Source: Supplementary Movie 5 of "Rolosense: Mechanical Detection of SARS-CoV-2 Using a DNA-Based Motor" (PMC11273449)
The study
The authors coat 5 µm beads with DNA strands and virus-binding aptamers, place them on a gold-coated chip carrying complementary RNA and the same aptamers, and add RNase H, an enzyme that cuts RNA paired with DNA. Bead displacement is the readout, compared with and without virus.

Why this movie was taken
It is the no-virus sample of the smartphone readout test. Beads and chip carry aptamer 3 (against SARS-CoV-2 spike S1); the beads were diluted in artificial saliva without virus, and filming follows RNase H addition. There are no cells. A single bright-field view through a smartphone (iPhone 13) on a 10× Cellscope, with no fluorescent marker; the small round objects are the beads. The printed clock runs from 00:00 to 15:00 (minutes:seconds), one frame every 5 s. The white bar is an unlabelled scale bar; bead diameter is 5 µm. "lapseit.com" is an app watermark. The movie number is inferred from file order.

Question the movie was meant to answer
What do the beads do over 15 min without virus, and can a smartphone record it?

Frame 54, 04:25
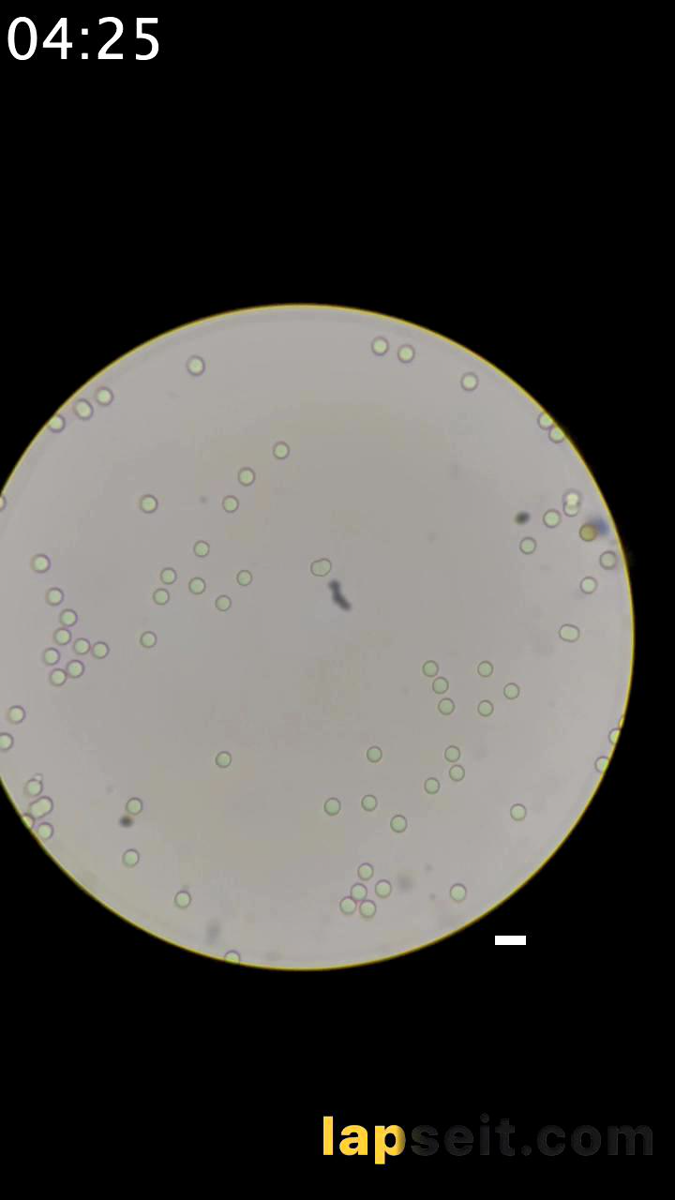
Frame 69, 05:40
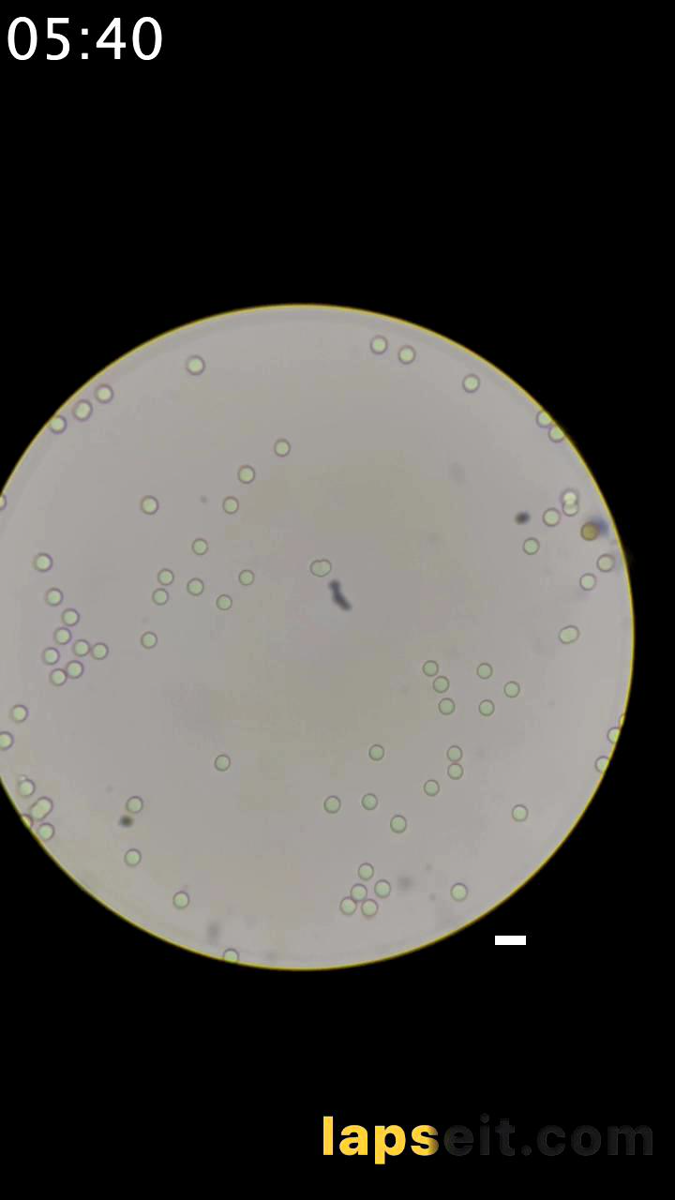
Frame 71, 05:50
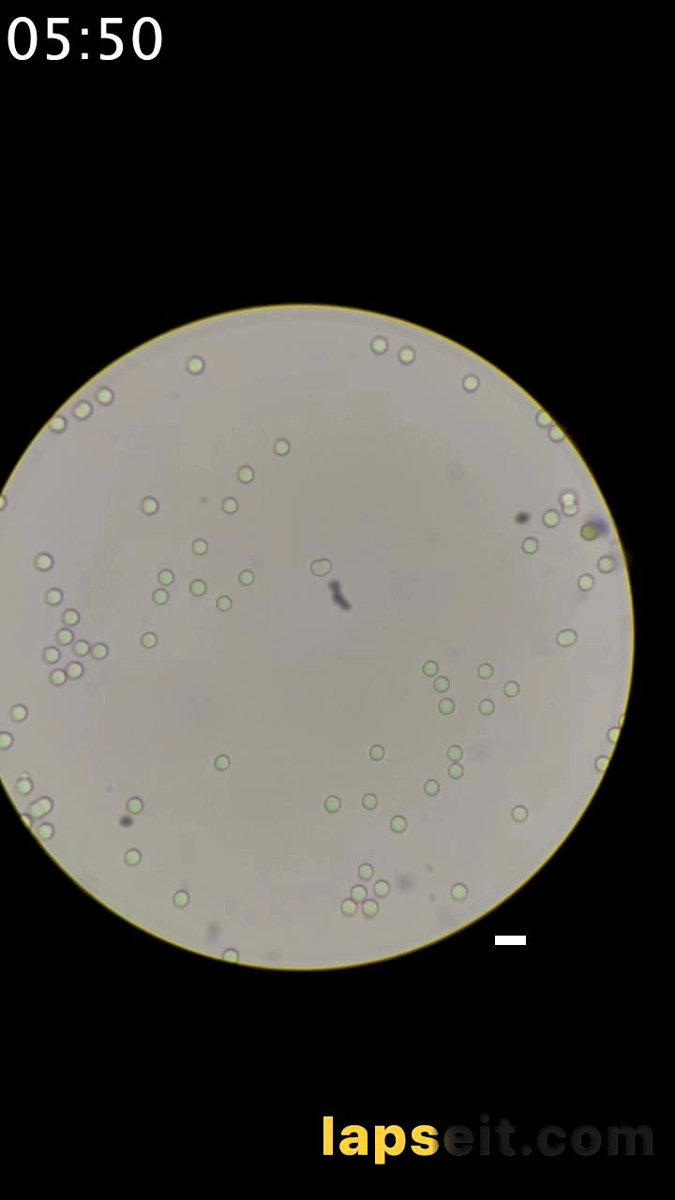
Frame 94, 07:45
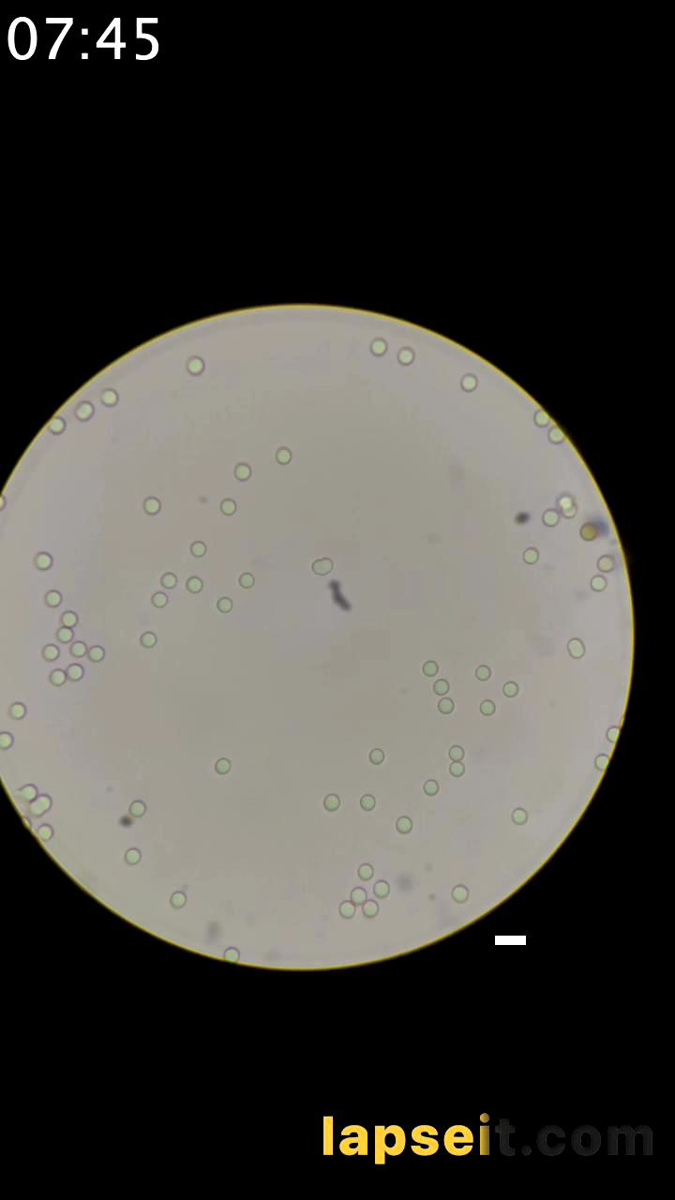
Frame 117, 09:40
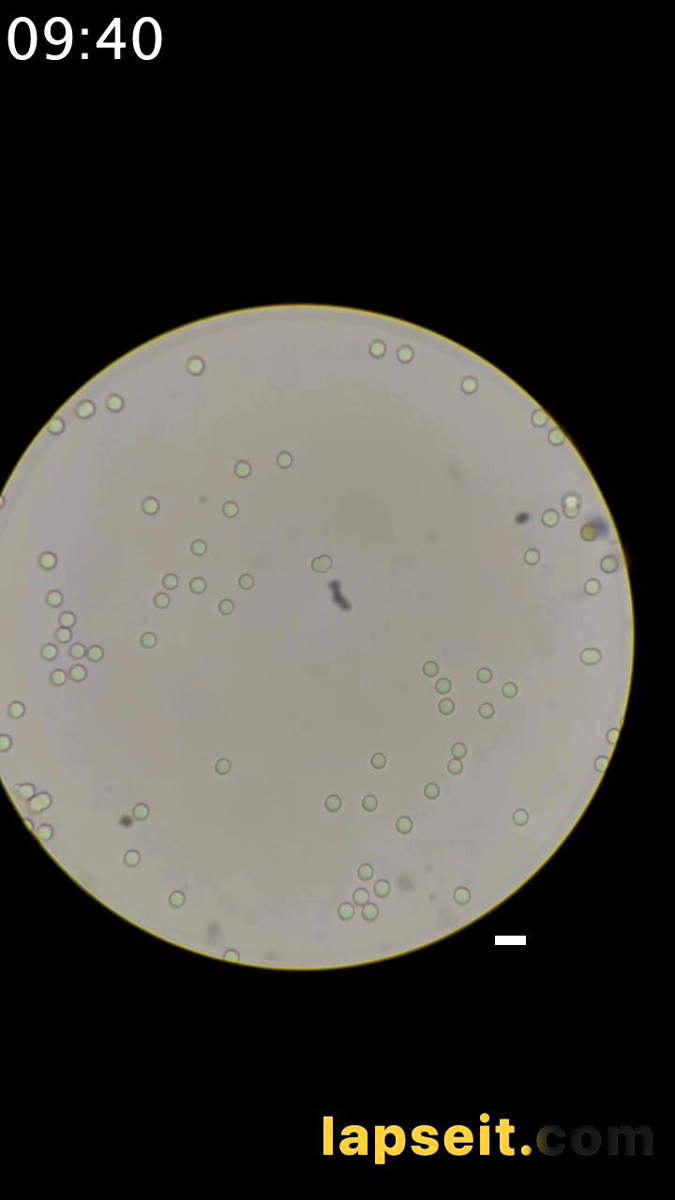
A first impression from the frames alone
Two beads close up, swing around each other in one direction by about 45-60°, then hold that angle. The notes do not mention this pair. The two beads start with a visible gap and draw together until they touch or nearly touch by about 06:50-07:45. Their shared axis then turns the same way in nearly every sampled frame, from near vertical at 07:45 to roughly 45° by 11:30. It stays close to that angle until 15:00, while a small gap appears to reopen. The lower bead moves inward under its partner as the upper bead shifts outward. Independent wander of two slowed beads would not be expected to keep them close, turn them steadily and then stop them together. Inference: motors in contact may roll or gear around each other, one may follow RNA left intact beside the other's consumed patch, or weak bead-bead sticking may tether them without any virus. Chance diffusion with hard contact remains possible because only one pair does this. Bead-bead adhesion without virus would matter for an assay whose premise is aptamer-virus bridging.

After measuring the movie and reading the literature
Two touching beads pivot briefly, then part
In a virus-free sample, two enzyme-driven beads wandered into each other, stayed in contact for about six minutes while the line joining them turned about 50 degrees, then drifted apart again; similar turns are seen among touching moving beads in another virus-free film of the same study.

These beads roll by binding RNA on the chip and moving on as RNase H cuts it. The question is whether one pair in this virus-free smartphone film does more than wander: meet, swing one way and lock.

What cannot be tested comes first. There is no RNA-depletion image, bead spin is invisible, and no film lacks RNase H or aptamer. The cause below is therefore inference.

The event itself is real. I followed both centres in every frame. They start 6.8 µm apart, reach contact spacing (about 5 µm) at about 07:10 and stay near it until about 13:00. In contact their axis turns from about 92° to 41-45°, almost without reversal, against noise of about 1°. Crops show two beads sliding past one another. The ending needs correcting: the gap reopens to 6.25 µm by 15:00. They separate rather than lock.

That separation argues against a lasting bond in this pair. Their steps in contact show no co-movement (correlation -0.13, few steps), and speeds are only modestly raised. Lasting contact needs no attraction: independent walkers started in contact stay together in 36-43% of runs.

The turn is less common. Among walkers that stay together it occurs in 1.1% for typical beads, 2.9% for fast ones, and 10% using this pair's own contact steps, which is generous. A stricter simulation including the approach gave 0.03%. This pair is one of seven tracked contact pairs in the film, so one such turn per film would be expected in roughly 8-52% of films. I call it moderately unusual.

In the virus-free film S1, 8 of 21 contact pairs turn at least 45° in a similar time, in both directions. Several of the eight are doubtful or unviewed; three are clear by eye. Doublets also turn in S2 (two) and S3 (one), by eye. The two touching pairs in stalled samples hold their angle: S6, measured, and S4, by eye. Two pairs are too few to establish that turning requires mobility.

One result goes against pure independence: S1 contact pairs exceed 45° in 22 of 212 windows, against 4.5% expected. Steering by a neighbour's consumed RNA could do this; so could crowding. Windows overlap, and I ran no per-pair test.

The figures (2, 4, 5) and passages examined report displacement and stalling only. The nearest paper opened describes bound, field-driven rollers that orbit. What remains is a brief contact-and-pivot between unbound motors, most likely chance contact, of low interest.

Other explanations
Steering by consumed RNA or other weak mutual interaction (about 20%). For: the S1 excess; the two beads have persistent MSD exponents (1.47, 1.56 against 1.23 for isolated beads) and the lower bead a 1-min step correlation of 0.55 against 0.16. Against: S1 windows overlap, and its null uses isolated beads while contact pairs sit in crowded groups. Untestable here: no depletion image.
Virus-free bead-bead stickiness or tether (about 11%). For: spacing is steady at 4.7-4.8 µm from 10:00 to 11:40 while the axis turns about 25°. Two pairs in the main film (31-40, 38-40) stay under 4.6 µm throughout and two doublets persist in S2 and one in S3, so sticking is possible in other pairs. Against: this pair parts; 31-40 and 38-40 lie in the lens-distorted margin and track 40 was partly interpolated; S2 and S3 contain virus.
Geared co-rolling (about 3%). Not testable: spin is invisible in unmarked beads. No consistent sense of rotation in S1.
Drift, optical or compression artefact (about 1%). Spacing and angle are differential, noise is about 1°, and the neighbouring third bead moves differently.

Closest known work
PMC10191443 (Quincke roller clusters, opened at passages): nearest opened paper outside the source. Same: two rolling spheres turning together near a surface. Differs: bound dumbbells, field-driven, sustained orbits, far faster.
PMC11273449 (source, opened): same motors; single-bead displacement and depletion tracks, no pair behaviour found.
PMC10891099 (Lawnmower burnt-bridge motor, abstract only): motion toward unvisited substrate; peptide lawn, no pair contact in the abstract.
PMC9228586 (burnt-bridge ratchet model, abstract only): single motor.
From memory only, not found in the searches: earlier work on dimerised RNase H rolling DNA motors moving in straighter lines.
What is left as new: only a description of brief contact-and-pivot between unbound DNA motors, with no mechanism shown.

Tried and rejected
Surrogates started at 6.75 µm gave 0.03% for a long contact run with at least 45° of turn, and 0.4% among long contact runs. These go against the chance reading. I give them less weight because they fix the pair's features after the fact and use less persistent beads.
Rigid doublet: rejected by the reopening gap. Consistent handedness: rejected, both signs in S1.
Doubts about the S1 count of 8: 146-141 has a spacing of 3.6 µm, so is probably out of focus or mis-centred; 105-102, 135-126 and 97-61 were not viewed; 123-117 sits in a crowd. Viewed and clear: 116-114, 130-81, 109-108, so at least 3 of 21.
In S2-S4 turning was judged by eye because drawn trails hide beads. No burnt-bridge simulation and no per-pair significance test for S1 were run.

